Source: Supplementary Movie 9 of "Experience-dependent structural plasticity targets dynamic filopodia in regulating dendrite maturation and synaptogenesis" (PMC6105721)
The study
The authors film the dendrites of ventral lateral neurons (LNvs), which receive input from the larval photoreceptors, in intact brain explants, and ask how age, light experience and particular genes affect the movements of fine dendritic branches.

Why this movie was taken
It is the control (pdf>Dicer2, CD8:GFP; label "Dicer") for a cell-specific RNAi knockdown of Amphiphysin. One LNv, from a larva 120 h after egg laying raised in 12 h light:12 h dark, carries membrane-tagged CD8:GFP, displayed in red. White/grey spots mark tracked branch tips; thin lines are their tracks, coloured by time (blue early, red late), with tracks already drawn in the first frame. Single panel: maximum-intensity projections of two-photon stacks, 1 min per frame, ten images played twice. The clock's last digits (00 to 09) correspond to minutes. Scale bar 5 µm.

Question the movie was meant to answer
In this control neuron, which branch tips extend, retract, appear or stay still over about ten minutes, and how far do they move?

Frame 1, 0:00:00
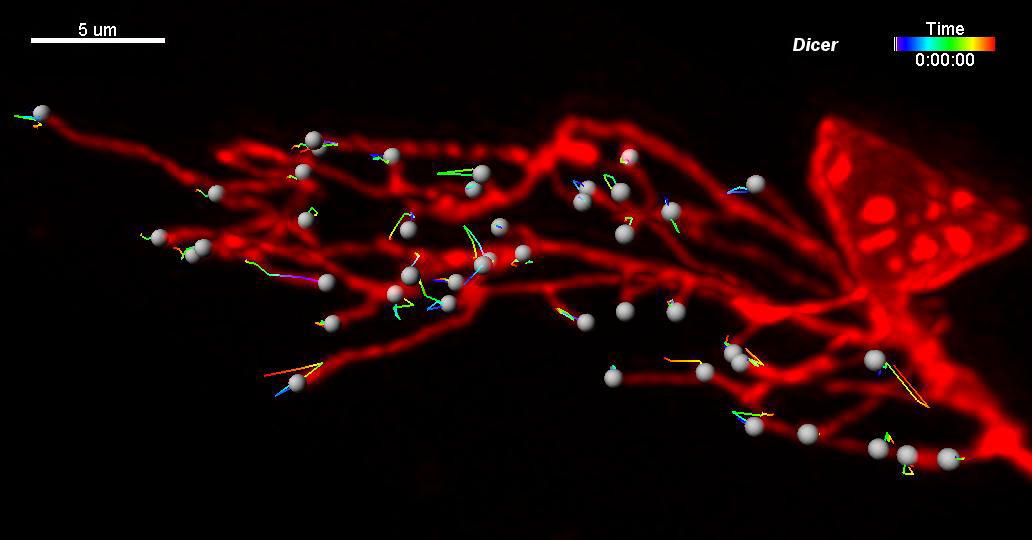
This is a ventral lateral neuron, a clock neuron whose dendrites receive input from larval photoreceptor axons in the optic neuropil. CD8:GFP outlines its plasma membrane and also fills bright compartments in the cell body, probably secretory or endosomal membranes; the membrane outline is weak along the straight far side of the soma, so the imaged volume probably cuts through it. A thick neurite leaves the cell body, and long, thin dendrites spread away from this region, carrying short side twigs. In dendrites generally, actin assembly pushes such twigs out and its disassembly or contraction draws them back, while added and recovered membrane accommodates the change in length. In other fly larval neurons presynaptic contact promotes dendrite growth locally (PMC9728994), but the photoreceptor axons are unlabelled here. By its label this cell expresses Dicer2 without the knockdown, so Amphiphysin, a protein that binds and curves membrane, should be intact; the images themselves do not report it.

At 120 h the neuron already has an elaborate, continuous arbor, with no beading or fragmentation that would suggest damage. More than forty tracked tips lie along it, many on short twigs among the longer branches rather than only at its outer edge. One, in the distal mid-arbor, ends a faint twig about 3 µm long that hangs back toward the soma from a distal dendrite. One frame cannot show motion, but the pre-drawn tracks forecast mostly local movement of about a micrometre or less, with a few excursions near 2–3 µm, some doubling back. That suggests a lasting framework whose twigs still explore.

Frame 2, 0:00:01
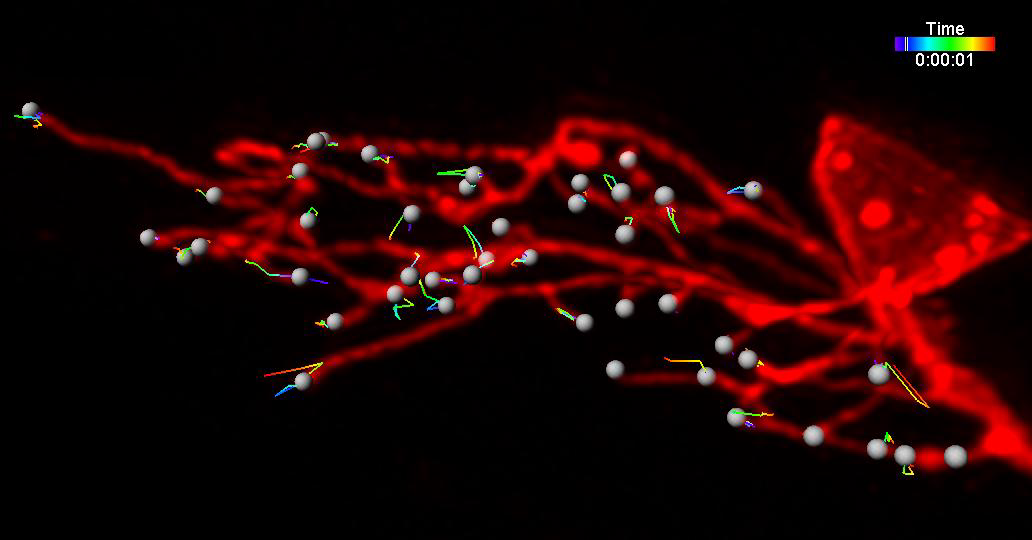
Individual dendritic tips are now moving independently while the larger dendrites barely shift, so length is probably controlled locally, twig by twig. The faint mid-arbor twig is retracting: it hangs back toward the soma from a distal dendrite, and its tip withdraws about 1 µm toward that parent, leaving the stretch it occupied a minute ago empty of membrane. Actin disassembly or contraction probably drives this, with the surplus membrane taken up by the parent. Elsewhere tips advance: the distal tip of the longest branch gains about 0.4 µm away from the cell body, and a short stub on a lower proximal branch gains about 0.7 µm. The end of the long lower-distal branch draws back about 0.2 µm, close to tracking error. Many other tips barely move, perhaps because contacts or a settled cytoskeleton hold them.

Because neighbours differ in direction and distance, drift of the whole brain cannot explain these shifts. In the cell body, the CD8:GFP-rich compartments are rearranged, and bright membrane now lies where the soma meets the neurite; this could reflect organelle traffic or a small change in the depth sampled, and nothing links it to the tip movements.

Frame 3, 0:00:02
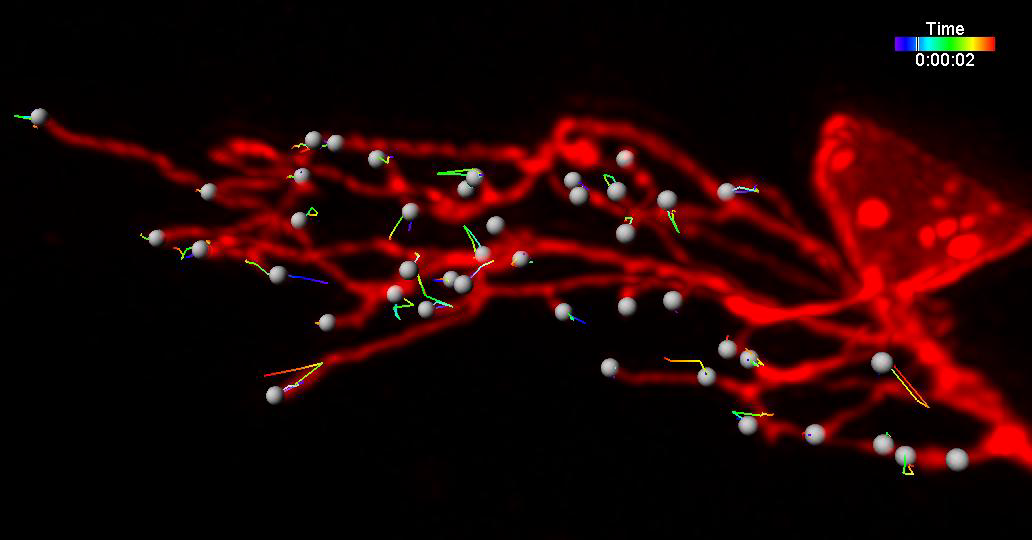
Several dendritic tips have switched direction within a minute, so the twigs seem to be probing back and forth rather than growing steadily. The lower-distal branch, which had barely drawn back, now lengthens by about 1.2 µm. The longest branch retreats about 0.4 µm, cancelling its earlier advance, and the lower proximal stub gives back most of its gain. Near the cell body, a thin upper dendrite that runs out from the soma extends about 0.9 µm, its new end curving toward a larger dendrite. A short mid-arbor side twig draws in about 0.9 µm toward its parent. The faint mid-arbor twig does not reverse: it retracts a further 0.9 µm toward its distal parent, and the length it gave up stays empty, so it has lost about two thirds of itself in two minutes.

The mid-arbor parent dendrites and many other tips stay put, so these changes are local. Each twig's actin probably shifts between net assembly and disassembly or contraction, while membrane is supplied or recovered to match. Somatic compartments have rearranged again, with the largest staying in place.

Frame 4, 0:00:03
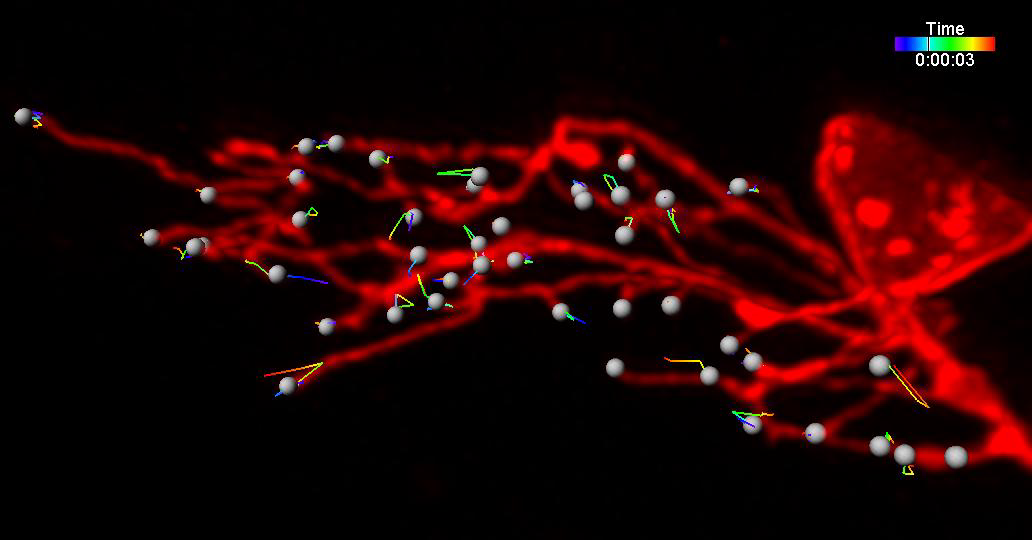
Both of the arbor's longer exposed tips have reversed again, so the back-and-forth probing continues. The longest branch regains ground, advancing about 0.6 µm beyond its last position, while the lower-distal branch gives back roughly half of its last extension. Because the two change in opposite senses, each twig's own balance of actin assembly and disassembly probably sets its course. The upper dendrite near the cell body also turns, withdrawing about half of the length it had just gained. The faint mid-arbor twig, after two minutes of retraction, pauses with roughly a third of its length left, perhaps because actin loss has stalled or a contact is holding the stub.

Among the crowded mid-arbor twigs, three tips shift about 0.6–1 µm, but the overlapping dendrites leave extension or retraction uncertain. Most proximal lower tips barely move, and the main dendrites persist. Smaller somatic compartments rearrange again around the stable large one, with no visible link to the tips.

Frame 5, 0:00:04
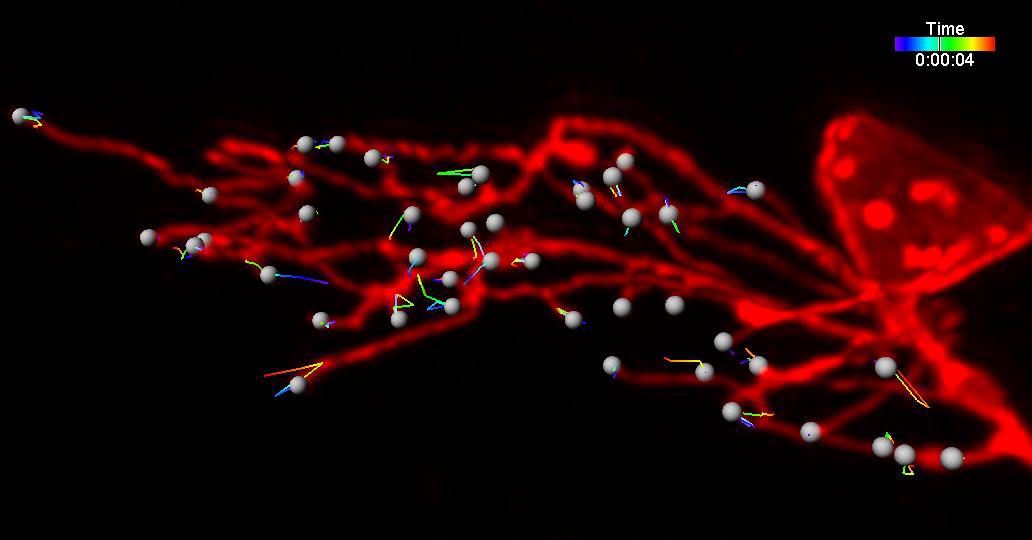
The twigs are still probing independently, and now one lost twig is being partly regrown. The short mid-arbor side twig that drew in two minutes ago lengthens again by about 0.6 µm, so its actin has probably returned to net assembly. The lower-distal branch instead shortens for a second minute, by about 0.4 µm, and has lost most of its earlier gain. The longest branch almost pauses, while the faint mid-arbor twig resumes its withdrawal by about 0.3 µm, so whatever stalled it was brief.

Nearer the cell body, a lower stub extends about 1 µm again, along much the same path as three minutes ago. The thin upper dendrite withdraws the rest of its gain and its end is back where it started: a complete probe and recall in three minutes. In the middle of the arbor one twig pushes about 0.6 µm into the gap above its dendrite, and other crowded tips move about 0.8 µm with unclear growth sense. Most distal tips hold, so remodelling remains confined to fine processes. Smaller somatic compartments regroup while the large one persists.

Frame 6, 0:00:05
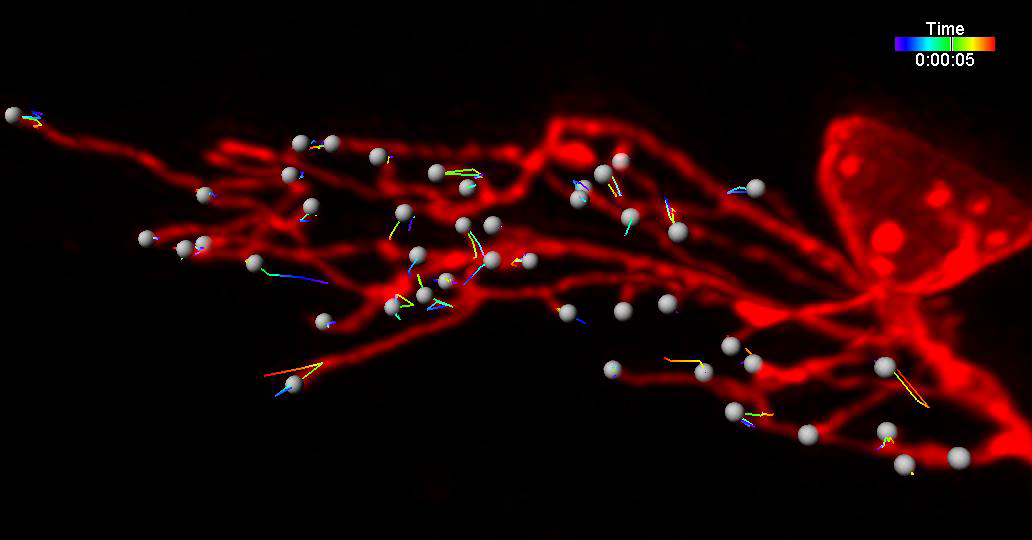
One twig is now fully withdrawing as others shoot out. The faint mid-arbor twig retracts about 0.6 µm more and its tip reaches the edge of its distal parent; no process remains where it lay at the start, so actin loss has probably dominated overall and the parent has absorbed its membrane. In the upper mid-arbor a new protrusion instead extends about 1.7 µm into the space between two dendrites, with faint membrane joining the tip to its origin, one of the fastest advances so far. The twig in the middle of the arbor also reaches its fullest extent, about 1.3 µm out from its position three minutes ago. The longest branch extends slightly, by about 0.3 µm, while the lower-distal branch stops shortening. On the lower proximal dendrite, two neighbouring tips move away from opposite sides of the shaft by about 0.6 and 0.4 µm, probably as twigs push out, and a short lower mid-arbor twig draws about 0.5 µm back.

The framework itself is slowly stretching: the soma now lies about 0.4 µm, and the distal dendrites about 0.4 µm the other way, from where they began, while the arbor's middle stays fixed. Such shared shifts are not growth.

The large somatic compartment, steady until now, lies about 1 µm nearer the neurite base, suggesting transport or a different organelle entering the sampled depth.

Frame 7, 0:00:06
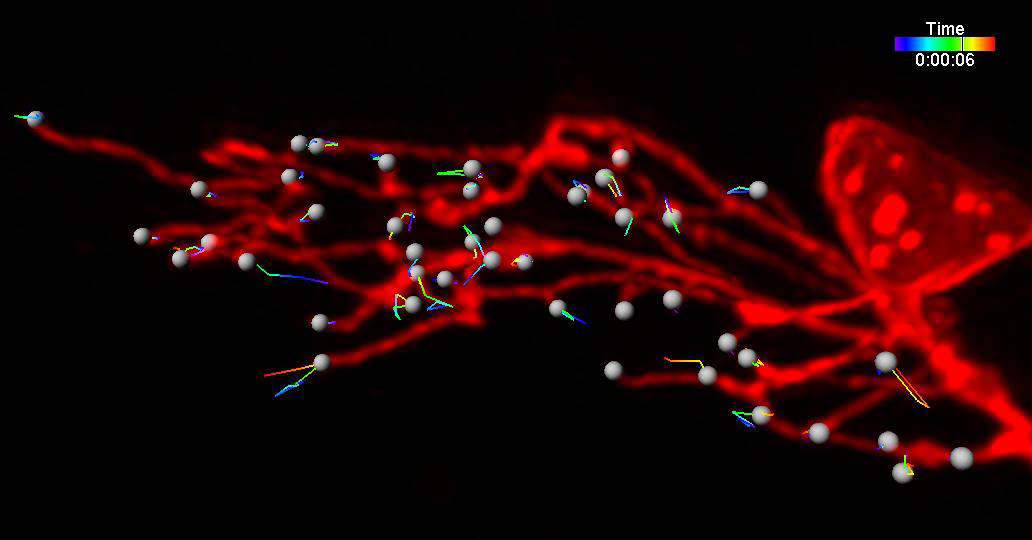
Withdrawal now prevails among the active processes. The longest branch draws back about 0.8 µm, erasing most of its recent gains, and the lower-distal branch, stationary last minute, shortens by about 1.3 µm, its fastest retraction so far. The upper mid-arbor protrusion retracts about 1.4 µm, nearly all it had put out a minute ago, and the twig in the middle of the arbor gives up about 0.7 µm. Close to the soma, the lower stub moves about 0.9 µm back to its parent shaft. Actin disassembly or contraction probably prevails in each, with surplus membrane recovered. A shared signal is possible but not shown, because of the paired twigs that had just pushed out one draws back while the other moves a little farther out, and most tips stay where they were.

The faint mid-arbor twig has nothing left to lose: its tip sits at the parent's edge and shifts only about 0.3 µm, much of which could be movement of the parent itself.

A large somatic compartment again lies close to its earlier position, so last minute's apparent transport more likely reflected changing depth or different organelles.

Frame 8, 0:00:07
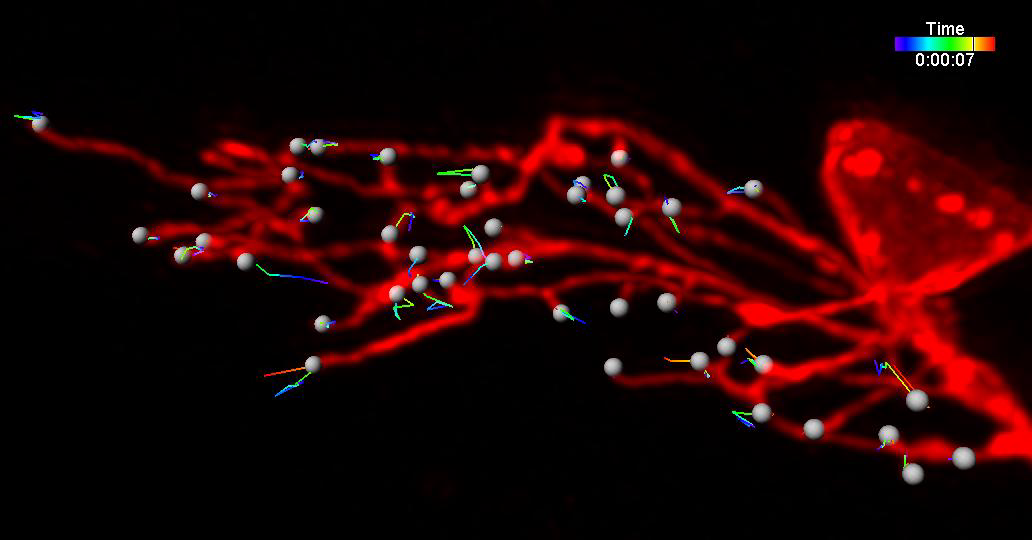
The shaft of the lower-distal branch swells as its tip turns from retraction to growth: over several micrometres it goes from about 0.3 to 0.5 µm wide and becomes much brighter for CD8:GFP, while the tip regains about 0.3 µm. Membrane delivery or the slackening of a shaft that has just shortened could both do this; nothing here separates them. The longest branch draws back about another 0.3 µm, so the two exposed ends no longer retract together, which favours coincidence over a lasting shared signal last minute.

On the proximal dendrites, one tip rises about 0.6 µm off its shaft as a twig begins to emerge, while a neighbour withdraws about the same distance to its own dendrite. Near the neurite base, one lower tip shifts about 1.9 µm toward the thick neurite. Several faint processes cross there, so I cannot tell whether this twig grew or withdrew; a real change this quick would probably need rapid actin turnover. The faint mid-arbor twig stays withdrawn at its parent.

The large somatic compartment is no longer in its usual place, and another now lies toward the cell's outer edge, again consistent with traffic or a change in sampled depth.

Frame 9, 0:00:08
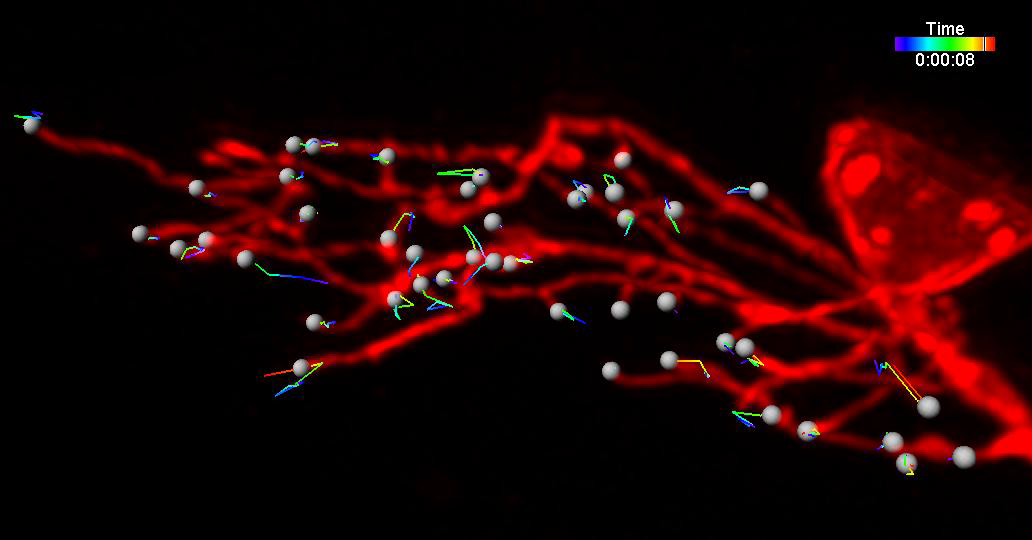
A new twig is growing out along the proximal dendrite: the tip that rose off its shaft a minute ago advances a further 1.1 µm away from the soma, and membrane now fills ground beside the dendrite that was dark before. Actin assembly probably drives it. Nearby, the tip that had just sunk to its shaft moves back out about 0.9 µm, so that withdrawal was not lasting elimination, and the site probably kept the machinery to regrow a twig.

Extension has also returned to the exposed dendrite ends: the lower-distal branch lengthens about 0.5 µm for a second minute, its shaft still thick and bright, and the longest branch ends two minutes of withdrawal by regaining about 0.3 µm. Such small, similar steps do not establish a shared signal.

The fast tip near the neurite base slows to about 0.5 µm on the same heading. The faint mid-arbor twig shows no regrowth. The main dendrites persist, and somatic compartments regroup again without visible connection to the tips.

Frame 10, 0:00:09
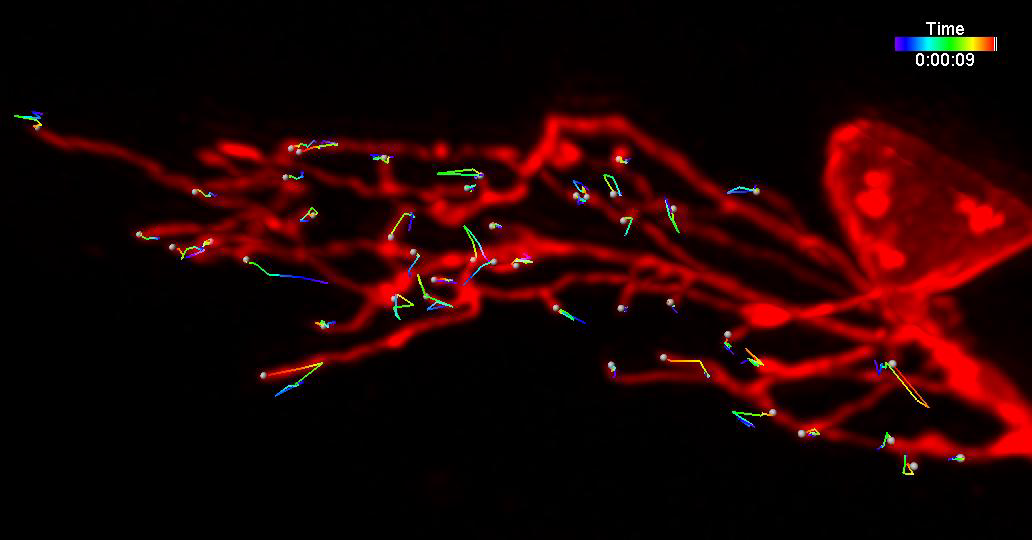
The lower-distal dendrite is now in its strongest growth phase, adding about 1.4 µm after two smaller advances, so actin assembly and membrane supply probably outpace removal there. It has more than recovered the length lost three minutes ago, and regrows on a slightly different line from the one it withdrew along, consistent with searching new territory. Its thickened shaft has slimmed again except for one bright swelling, as if membrane had moved on or gathered there. The longest branch again draws back about 0.3 µm, so the two ends remain independent.

The newly grown proximal twig keeps its length and adds about 0.2 µm. Its neighbour, which had pushed out a minute ago, is gone from its outer position, so it has probably sunk back to its shaft, though its marker is no longer visible. Near the neurite base, the fast tip jumps about 2.1 µm back to where it began. I see no clear twig at its outer position, so tracking between faint processes may explain this excursion as well as rapid turnover.

The faint mid-arbor twig stays fully withdrawn. Over nine minutes, this neuron pairs a lasting but slowly stretching framework with mostly reversible twig movements and a few net gains and losses.

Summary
This LNv keeps a continuous arbor while its twig tips explore independently, probably as local actin assembly and disassembly alternate and membrane is supplied or recovered. The clearest net loss is a faint mid-arbor twig, about 3 µm long at 0:00:00, which retracts into its distal parent by about 0:00:06 and does not return. A short side twig ends about 1.2 µm nearer its parent despite a brief regrowth at 0:00:04. Gains are the lower-distal branch, which retracted about 1.3 µm at 0:00:06, then regrew to end about 1.2 µm further out, and a proximal twig that emerged beside its dendrite from 0:00:07. Other processes probed and returned: a thin upper dendrite near the soma (out at 0:00:02, back by 0:00:04) and an upper mid-arbor protrusion (1.7 µm out at 0:00:05, mostly back a minute later). The longest branch reached about 1 µm beyond its start by 0:00:05 and ended about 0.7 µm to one side of its start.

The framework is not fully still: the soma and neurite base move about 0.5–0.7 µm one way and the distal dendrites about 0.5–0.7 µm the other, while the middle stays fixed. Similar net displacements in distal tips need not be growth.

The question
The movie answers it for many tips. Extension is clearest in the lower-distal branch (0:00:07 to 0:00:09), the proximal twig (0:00:08) and the upper dendrite (0:00:02); retraction in the faint twig (0:00:01 to 0:00:05) and in the lower-distal and longest branches (0:00:06). About five in six tip steps are under 0.5 µm per minute, with a median near 0.2 µm; active tips move about 0.5–1.7 µm. Steps near 2 µm by the neurite base (0:00:07 and 0:00:09) may be tracking errors. Overlap hides some growth directions.

One cell cannot show Amphiphysin's effect, and the companion file cannot supply the contrast: Supplementary Movie 10, labelled as the knockdown, shows what appears to be this same arbor from the opposite side, with matching tip movements minute by minute. Which genotype was filmed cannot be told from the images.

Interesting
First, the arbor lengthens by about 1.1–1.3 µm between soma and distal dendrites, steadily over nine minutes, and the bend of an upper dendrite sharpens. The displacement is fairly certain; its cause is not. Explant relaxation, dendritic tension or a slow tilt of the sample could each do it. Co-labelling photoreceptor axons and registering volumes in three dimensions would show whether surrounding tissue moves too.

Second, the lower-distal branch's shaft thickens from about 0.3 to 0.5 µm at 0:00:07, just after its fastest retraction, stays thick at 0:00:08, and narrows to one swelling at 0:00:09 as the tip grows 1.4 µm. The change is clear, although the brightness is saturated; that retracted membrane is stored and then reused is a guess. Faster imaging with separate cytosolic, endosomal and actin markers would test it.

Third, the faint twig disappears entirely while neighbours a few micrometres away only probe and return. Lack of a stabilising axon contact might explain this, but no axon is labelled. Imaging labelled axons and presynaptic sites with dendritic actin would show whether twigs that persist are the ones in contact, and severing or silencing the axons would test whether contact is needed.

